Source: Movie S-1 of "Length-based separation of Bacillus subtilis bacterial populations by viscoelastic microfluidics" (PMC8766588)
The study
The authors pump B. subtilis, a rod-shaped bacterium found as single rods and as chains, through a straight channel beside a viscoelastic polymer solution (poly(ethylene oxide), PEO), and test how flow rates, PEO concentration and channel length affect where cells travel across the channel width.

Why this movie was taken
It is part of the basic description of cell positions under one condition. Strain ATCC 6633 cells were ethanol-fixed, so they do not swim, and stained with methylene blue; there is no fluorescent marker. Cells are about 0.8 µm wide and 1.2 to 24.6 µm long. Cell suspension enters from the side inlet, PEO sheath fluid from the middle inlet. The single greyscale view shows the end of the 20 µm wide straight channel (left) opening into the expansion region; black lines are channel walls. Printed labels: sample flow (Qs) 5 µL/min, sheath flow (Qsh) 40 µL/min, PEO 100 ppm, channel length 15 mm. High-speed camera, 30 µs exposure; frame interval not given. Scale bar 40 µm.

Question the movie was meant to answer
Is a cell's position across the channel width related to its length, and if so, how?

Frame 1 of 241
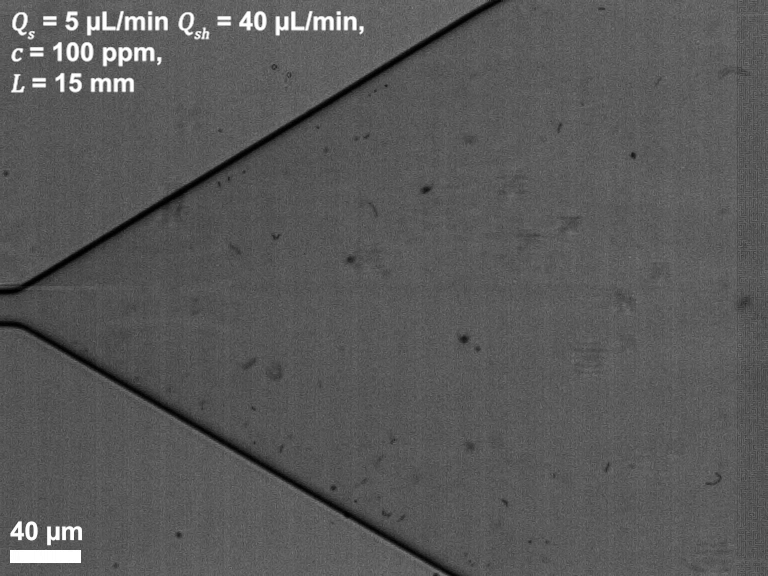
Each Bacillus subtilis rod is held in shape by a stiff peptidoglycan wall. When daughters divide but the wall between them is not cut by autolysins, they stay joined as a chain, so one culture holds bodies of nearly constant width but very different length. Ethanol has killed these cells and stopped their flagella, so swimming or chemotaxis cannot set their position; methylene blue, which binds nucleic acids and other anionic cell material, darkens them. Cells enter from the side inlet and so should begin near the walls, with PEO solution between them. In other viscoelastic channel flows, elastic stress drives particles toward the centreline with a force that grows steeply with particle size (PMC8433399), and fluid inertia can add to or oppose it. The test is whether long chains migrate farther than short rods over 15 mm; the expansion spreads the streams so that exit positions can be read.

In this frame, short rods and specks lie near both sloping walls, and a few curved bodies roughly 10 µm long, probably chains or filaments, lie farther inside. A blurred ring about 10 µm across, perhaps a curled chain out of focus, lies about 0.4 of the way from centreline to wall with a blurred rod behind it. Similar specks outside the channel show that some objects are stuck debris, and one frame cannot tell these from carried cells, so no length-dependent order can yet be claimed.

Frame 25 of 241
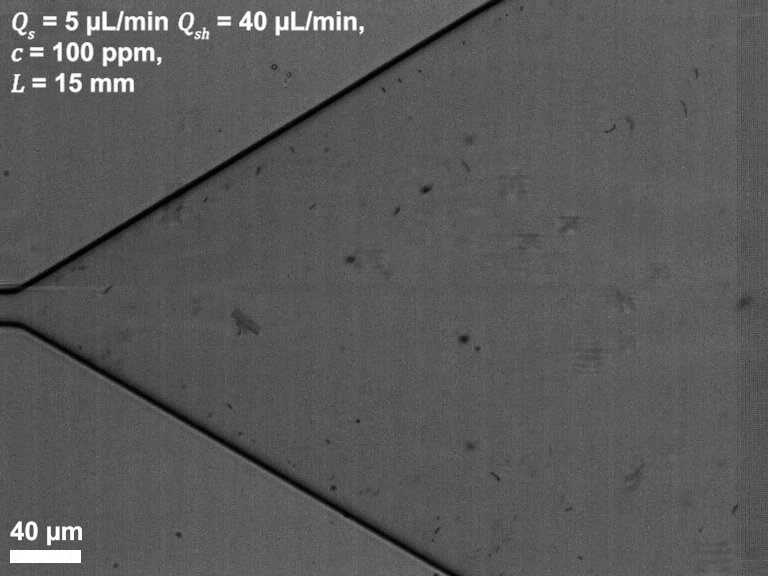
The flow is carrying dead cells out of the channel along diverging paths that follow the walls, and it pulls open what is probably a curled chain. The blurred ring opens into a C and then a shallow arc about 18–20 µm long, as a straight body about 10 µm long catches up and overlaps it. A flat ring merely turning edge-on would not get longer than its 10 µm width, so sideways stretching or elastic recoil has probably uncurled it. It drifts from about 0.38 to 0.44 of the way to the wall, so a long body is not always near the centreline.

Short rods travel close to each wall, while bent bodies roughly 8–10 µm long keep to paths about midway between wall and centreline. Their spread was probably set upstream, where uneven elastic stress in the PEO may have pushed longer bodies farther inward from the side-fed stream. The pattern fits but is loose: some rods only a few micrometres long also lie well inside. A broad body about 20 µm long and half as wide, newly arrived near the centreline, is too wide for one chain and may be a clump or debris. Most wall-side specks and curved bodies are carried; only some dark spots stay fixed.

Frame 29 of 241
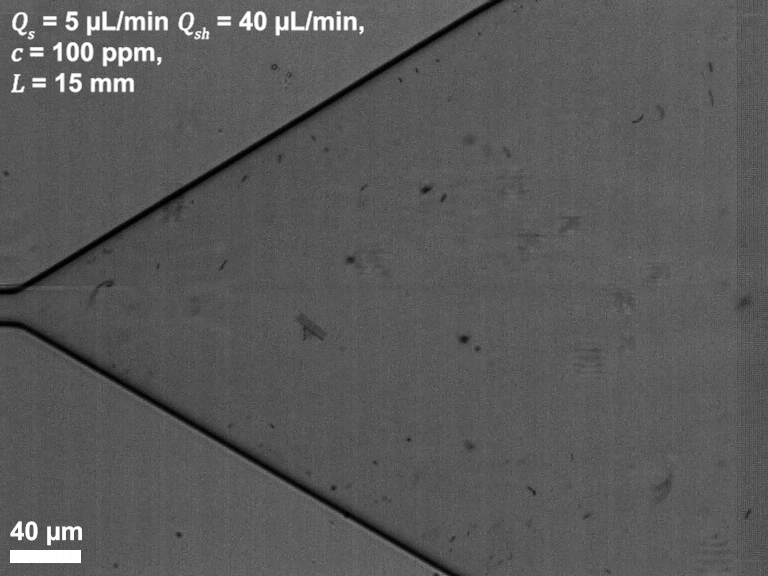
A curved, threadlike body at least 20 µm along its arc, probably an uncut chain, has just left the channel. It is the best candidate yet for a long cell body, since it is in focus and narrow enough for one. It lies between wall and centreline, with its trailing end near the centreline, as expected if longer bodies migrate farther inward. Length does not set position alone, however: a rod only about 6 µm long follows a similar inner path just ahead of it.

That rod swings from oblique toward crosswise as it moves out. The widening stream slows along its axis and stretches sideways, probably turning the stiff dead cell; the chain's bend may partly reflect the same forces. Rods beside the wall advance far less than the broad body near the centreline, showing drag at the wall. The broad body keeps its outline and fractional position, supporting passive transport here and sorting upstream; its irregular shape still suggests a clump or debris.

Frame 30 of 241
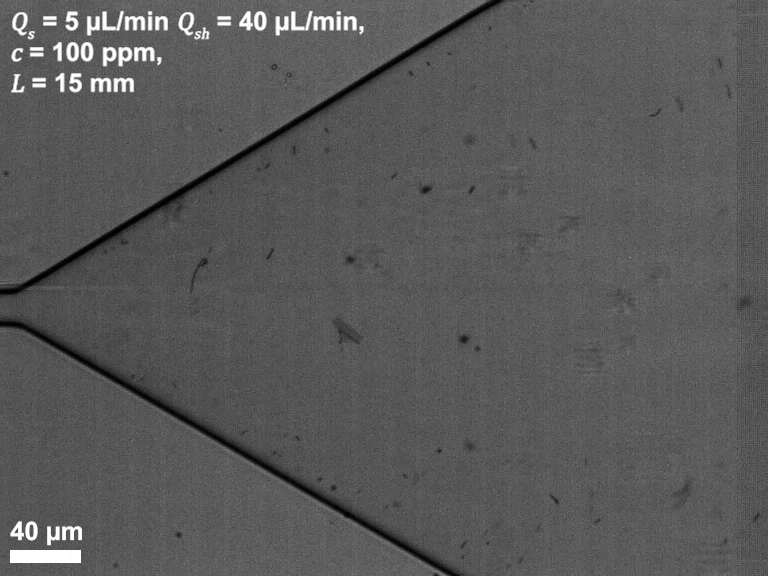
The widening stream is turning and partly straightening the long chain as it carries it. The chain moves about 55 µm, its shaft swings from oblique to nearly crosswise, and it now appears as one thin thread roughly 20 µm long with a small hook at its outer end. Other carried bodies also move about twice their usual distance, so this step probably spans two camera frames and is not a surge in flow. The hooked end was already thick and dark, so the hook probably existed before, blurred by faster motion. It may be a bend at a weak junction between joined cells, while sideways stretching draws out the rest.

The chain's midpoint stays a little over a quarter of the way from centreline to wall, and the 6 µm rod ahead stays near one third, so the expansion reorients cells without visibly re-sorting them. The chain is well inside the short rods hugging the walls, as expected if length favours inward migration in the upstream channel, but the inner rod lies only slightly farther out, which shows how much the positions overlap. The rod hardly turns now, probably because stretching weakens downstream.

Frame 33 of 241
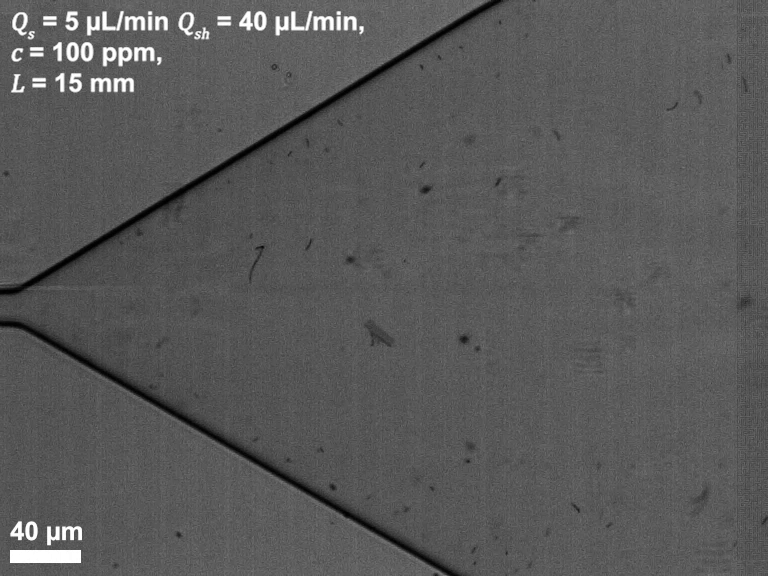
The slowing stream carries the long chain outward, while its hooked end changes shape and its shaft barely turns. The hook first looks like a small loop, then a thick tip, and finally an open, sharp bend with an arm about 5 µm long. The chain may be rolling about its long axis, or the bend may be opening at a junction between cells; one view cannot separate these. Counting the folded arm, the chain is at least 25 µm long.

The chain advances about 20 µm and then 15 µm (one frame between is a repeat), gaining on the inner rod because that rod is already in slower fluid. The chain stays about a quarter of the way to the wall, the rod one third, and a speck-sized body, possibly a short cell, beside the chain nearly half. This small group is ordered by length, as upstream sorting would predict, but three bodies cannot establish a trend.

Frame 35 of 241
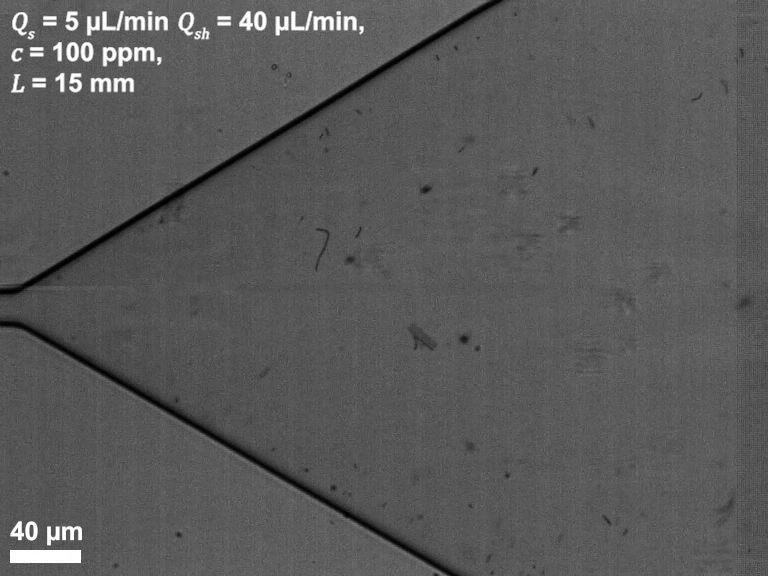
The folded arm of the long chain swings out of its fold and into the focal plane. The dead cells cannot grow, yet the arm lengthens in projection from about 4–5 to 7 µm while the shaft stays near 21 µm, so the arm probably pointed partly out of the plane before. The angle opens from acute to nearly square, so the bend itself is probably opening, with rolling perhaps helping to bring the arm into view. About 28 µm fits the whole chain, though blur adds to it, and the chain is at the long end of this population.

The chain still closes on the inner rod, from about 30 to 20 µm, while the speck that began beside it falls behind in slower fluid nearer the wall. The chain drifts slightly outward, from about 0.27 to 0.30 of the way to the wall, and the rod and speck shift by no more, so their order holds, supporting sorting upstream. Across the centreline, a faint, out-of-focus body about 5–6 µm long travels roughly 0.4 of the way to the opposite wall, farther out than the chain but well inside the wall-hugging rods. Every carried body moves farther in the second step by a similar factor, suggesting uneven frame timing rather than a surge.

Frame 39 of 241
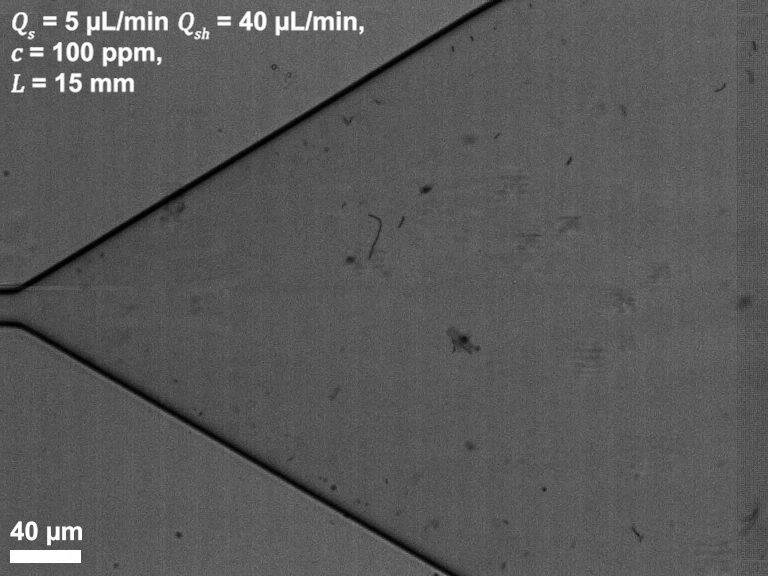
The flow keeps carrying the dead cells outward without re-sorting them. The long chain advances about 30 µm as its bend opens from nearly square to about 105° and becomes rounder. Its traced length stays near 28 µm and its ends move apart, so unbending of a flexible region spanning several micrometres explains this better than rolling alone. The chain's trailing end crosses a fixed dark spot without snagging, so the spot is probably stuck at another depth.

The chain has drifted to about 0.31 of the way to the wall, and the 6–7 µm rod is near one third. Farther out on the same side, a rod about 5 µm long stays near 0.4 and one about 4 µm long near 0.55, a loose length order.

A V-shaped pair close to the wall looks like two cells joined at their poles but is not. Two separate short rods travel one behind the other, and the trailing one catches up until they overlap in projection, so the pair should not be counted as a chain.

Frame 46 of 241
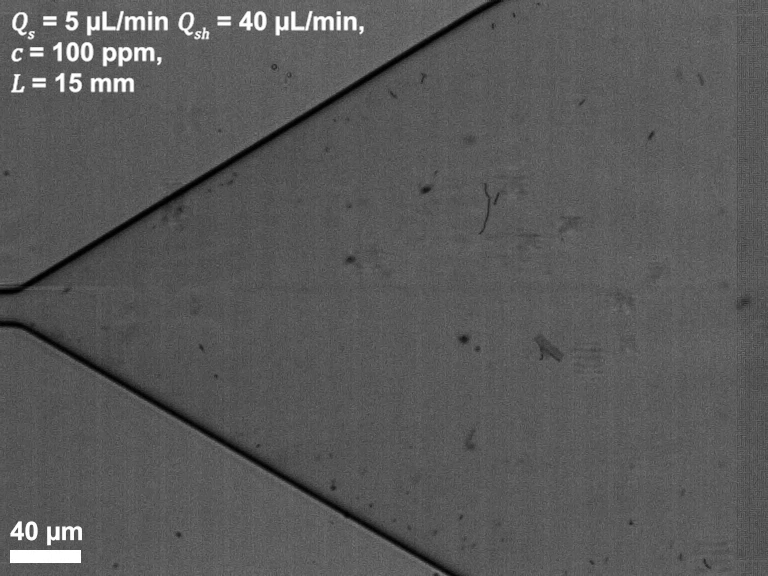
The widening flow is straightening the long chain. Its bend opens from about 105° to 150° while its traced length stays near 28–29 µm and its ends move apart from about 24 to 27 µm. The folded arm now points almost in line with the shaft, which rolling about the shaft alone cannot produce. The chain is probably unbending at a flexible cell junction, drawn out by sideways stretching or recoiling elastically from an earlier fold.

The chain has nearly drawn level with the inner rod, and both stay about a third of the way to the wall. That rod is only about 7 µm long, so a fourfold difference in length gives almost no difference in position here. Short rods still hug the wall, so the trend is loose. There the V-shaped pair separates: the rod that caught up emerges ahead and pulls away, so these were unjoined cells, probably at different depths.

The broad body has moved off fixed dark spots that it overlapped, revealing an angular plate, more likely debris than clumped cells.

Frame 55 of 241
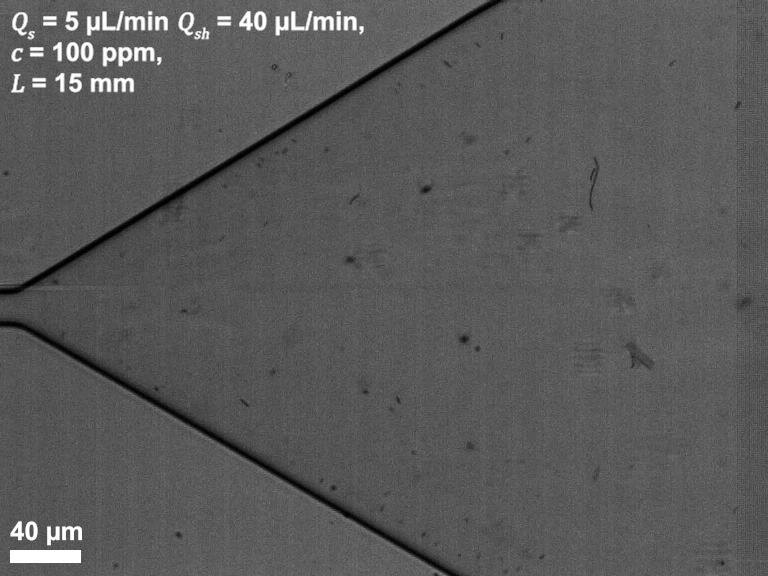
The long chain overtakes the inner rod: they overlap like a branch, then the rod begins to emerge behind it, having been carried about 55 µm to the chain's 61 µm. Neither visibly swings or shifts sideways, so they probably pass at different depths rather than collide. The chain stays near 29 µm and becomes almost straight midway (about 160–165°), then shows a bend of roughly 145–150° again. Its inner end first curls upstream, then straightens, then curls slightly downstream. Unbending alone would not reverse that curl, so a chain with bends in more than one plane is probably also rolling about its long axis.

Fractional position is not strictly conserved. Newly exited rods drift outward near the outlet, one from about 0.5 to 0.65 of the way to the wall, and the chain earlier drifted from just over a quarter to a third. The velocity profile probably flattens as the channel widens, so this need not mean active re-sorting.

That 0.65 rod is about 6–7 µm long, yet a rod of about 4 µm on the same side travels near 0.4. This reverses the expected length order and shows wide scatter among short bodies.

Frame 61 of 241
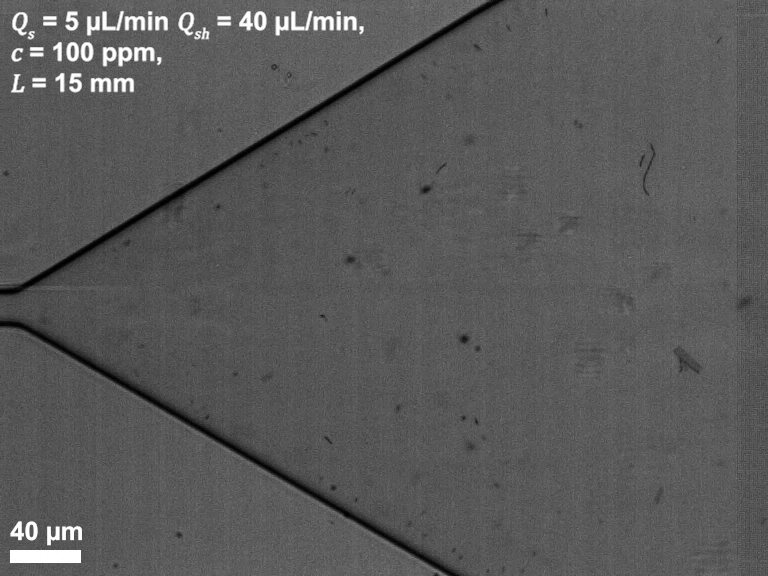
The slowing flow is no longer straightening the long chain. It has moved about 31 µm, still roughly 29 µm long along its contour and a third of the way to the wall, but the downstream curl of its inner end deepens, making a shallow S with the bend in its outer part. This continues the reversal of that curl, so rolling of a chain bent in more than one plane is likelier than bending by the flow.

Around it, fractional positions hold nearly steady, so the widening-related drift is mostly over. Bodies about 7 µm long travel at about 0.38 (the overtaken rod), 0.5 and 0.65, while the 4 µm rod stays near 0.4. A body only about 4 µm long runs nearest the centreline, at about 0.05, and covers 78 µm because it is still close to the outlet, where the stream is narrow and fast. Unless it is a longer cell tilted out of plane, it strongly contradicts a strict length order. Any length effect must be statistical, perhaps because cells entered at different depths or distances from the wall.

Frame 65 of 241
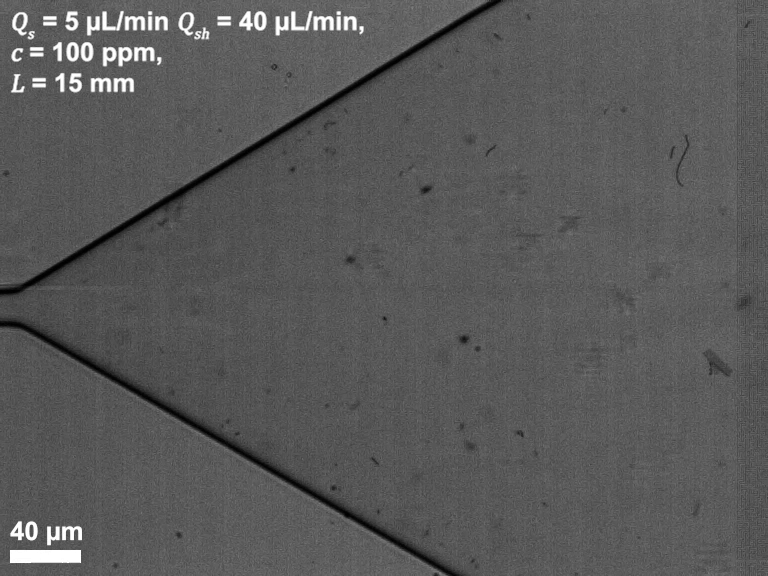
Flow speed varies with depth as well as width, and this brings two short bodies together. They travel about 0.4 of the way to the wall, one trailing the other by about 7 µm. The trailing body gains steadily and they now form a small hook. Since they share nearly the same lateral path, the trailing one probably lies in faster fluid nearer mid-depth. Overlap in projection is likelier than real contact, as it was for the V-shaped pair, and the hook should not be counted as a longer chain.

The long chain advances about 20 µm, slightly more than the overtaken rod, with its shallow S retained, so downstream stretching is now too weak to straighten it. It stays near 0.35 of the way out, while the roughly 7 µm rods remain near 0.5 and 0.67. The short body near the centreline stays there and turns without changing size: it has a compact dark part about 3 µm across and a faint tail that swings from oblique toward crosswise. It is therefore probably short, and remains an exception to the length trend unless it is debris.

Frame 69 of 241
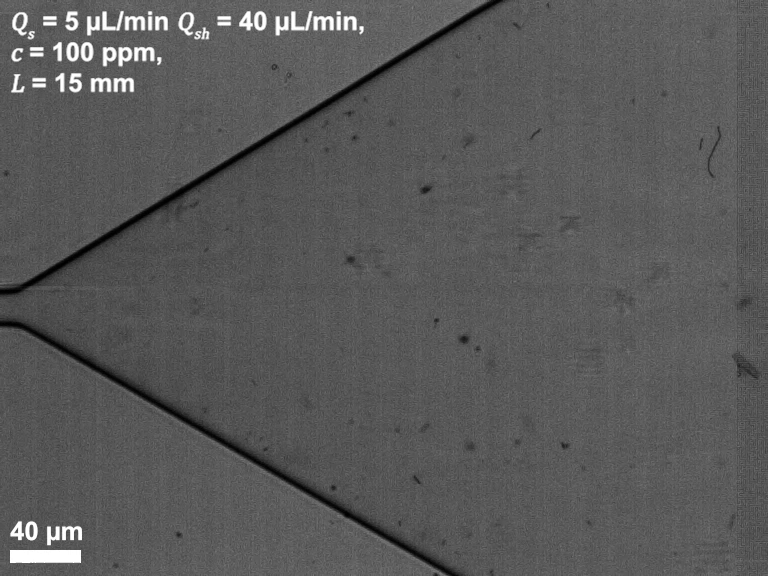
The widening flow carries the dead cells along straight diverging paths, and away from the walls their speed now depends mainly on how far they are from the outlet. The long chain advances about 18 µm, the overtaken rod beside it 16 µm, and bodies nearer the outlet 26–39 µm, including a short body about three-quarters of the way to the wall. The angular plate near the centreline goes no faster than the chain, so being near the centreline gives little extra speed here. Remaining differences probably reflect depth.

The chain keeps its shallow S and its length of about 29 µm, so stresses here are too weak to reshape it. The two close bodies fold into one compact spot, then show two lobes, which favours passing at different depths over a fixed joint. Fractional positions hold: chain 0.35, rods of about 7 µm 0.38, 0.52 and 0.67, and the short central body 0.05. The length trend remains loose.

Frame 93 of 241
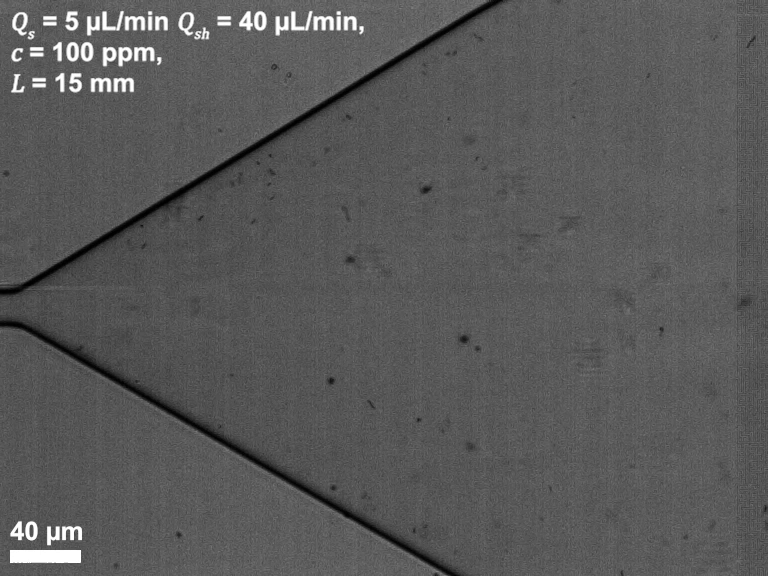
Fluid speed differences with depth pull the close pair apart, confirming that these were separate cells overlapping in projection. Their gap widens steadily, from about 6 µm soon after the overlap to about 15 µm, without any snag or stretching, so neither the compact spot nor the hook was a joined chain.

The long chain and angular plate leave the view, and the remaining bodies are all under about 9 µm. Among new arrivals, a 6 µm rod and, on the opposite side, a faint curved body of about 8 µm both lie about 0.44 of the way to the wall, while many shorter bodies lie at 0.7–0.9. This fits the loose length trend. Compact spots at 0.37 and 0.45 do not, unless they are rods seen end-on.

The new rod drifted outward from 0.36 to 0.44, repeating the adjustment near the outlet, so positions should be compared at similar distances downstream. The short central body stays near 0.05 while turning crosswise, and remains an exception.

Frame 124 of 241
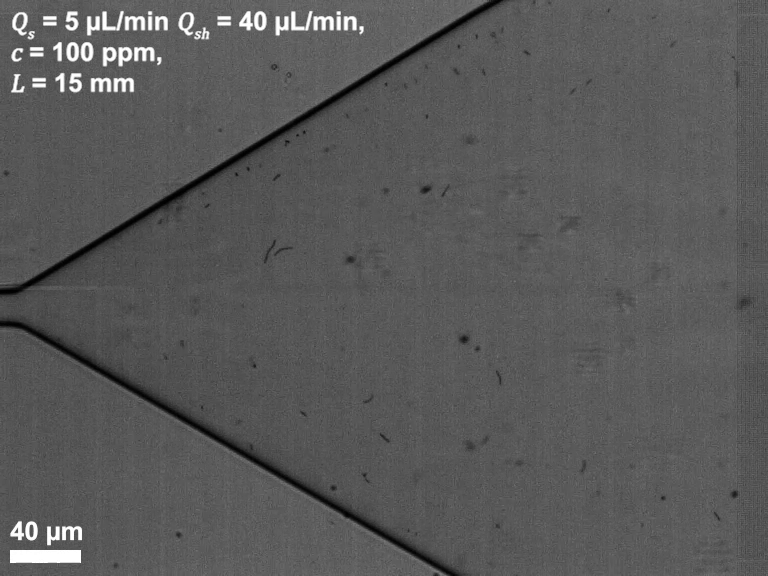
The flow delivers the clearest length contrast since the long chain. Two slender bodies, about 15 and 11 µm long and probably short chains, lie a third of the way to the wall. They were about 45 µm apart just outside the outlet, so they are separate cells despite now looking like a branched pair. The leader slows as the channel widens, and the follower gains, probably also because it sits in faster fluid nearer mid-depth.

Both drift from about 0.25–0.29 to 0.32, repeating the early outward adjustment. On the opposite side, a curved body of about 8–9 µm is farther in, near 0.23. Rods of 6–7 µm lie at 0.42–0.58, and compact cells near 0.9 advance slowly along the wall. This strengthens the trend expected from upstream, length-dependent migration, but 4 µm rods at 0.38 and 0.6 keep it loose.

The compact spot from 0.45 stays round all the way across, so it is unlikely to be a rod seen end-on; it is probably a clump or debris.

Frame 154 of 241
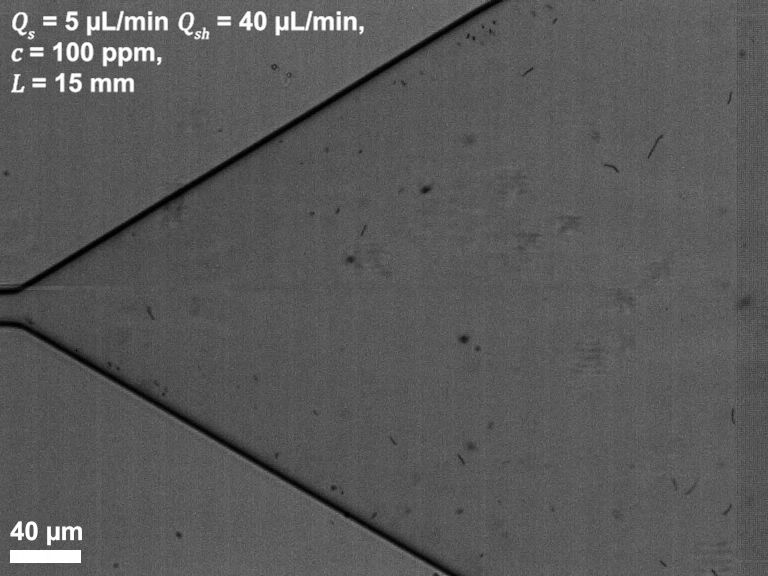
The two slender chains pass each other because they ride in fluid of different speed. The follower crosses its partner in an X and emerges ahead. Neither visibly catches, and they end about 28 µm apart, so these were separate cells, probably at different depths. The chain that now leads, about 15 µm long, holds a steady oblique line. The shorter, curved one shortens in projection as it swings through crosswise to slope the other way, probably tumbling or rolling in shear.

Both chains drift slowly outward, from about 0.32 to 0.37–0.40, so the outward adjustment continues well beyond the outlet. They travel about 225 µm while compact cells that started nearly level with them, at about 0.93 beside the wall, travel roughly 120 µm.

A newly arrived bent body of about 8–9 µm lies near the centreline, and the opposite 8–9 µm body stays near 0.25. Both fit the length trend, but a 7 µm rod at 0.73 keeps it loose.

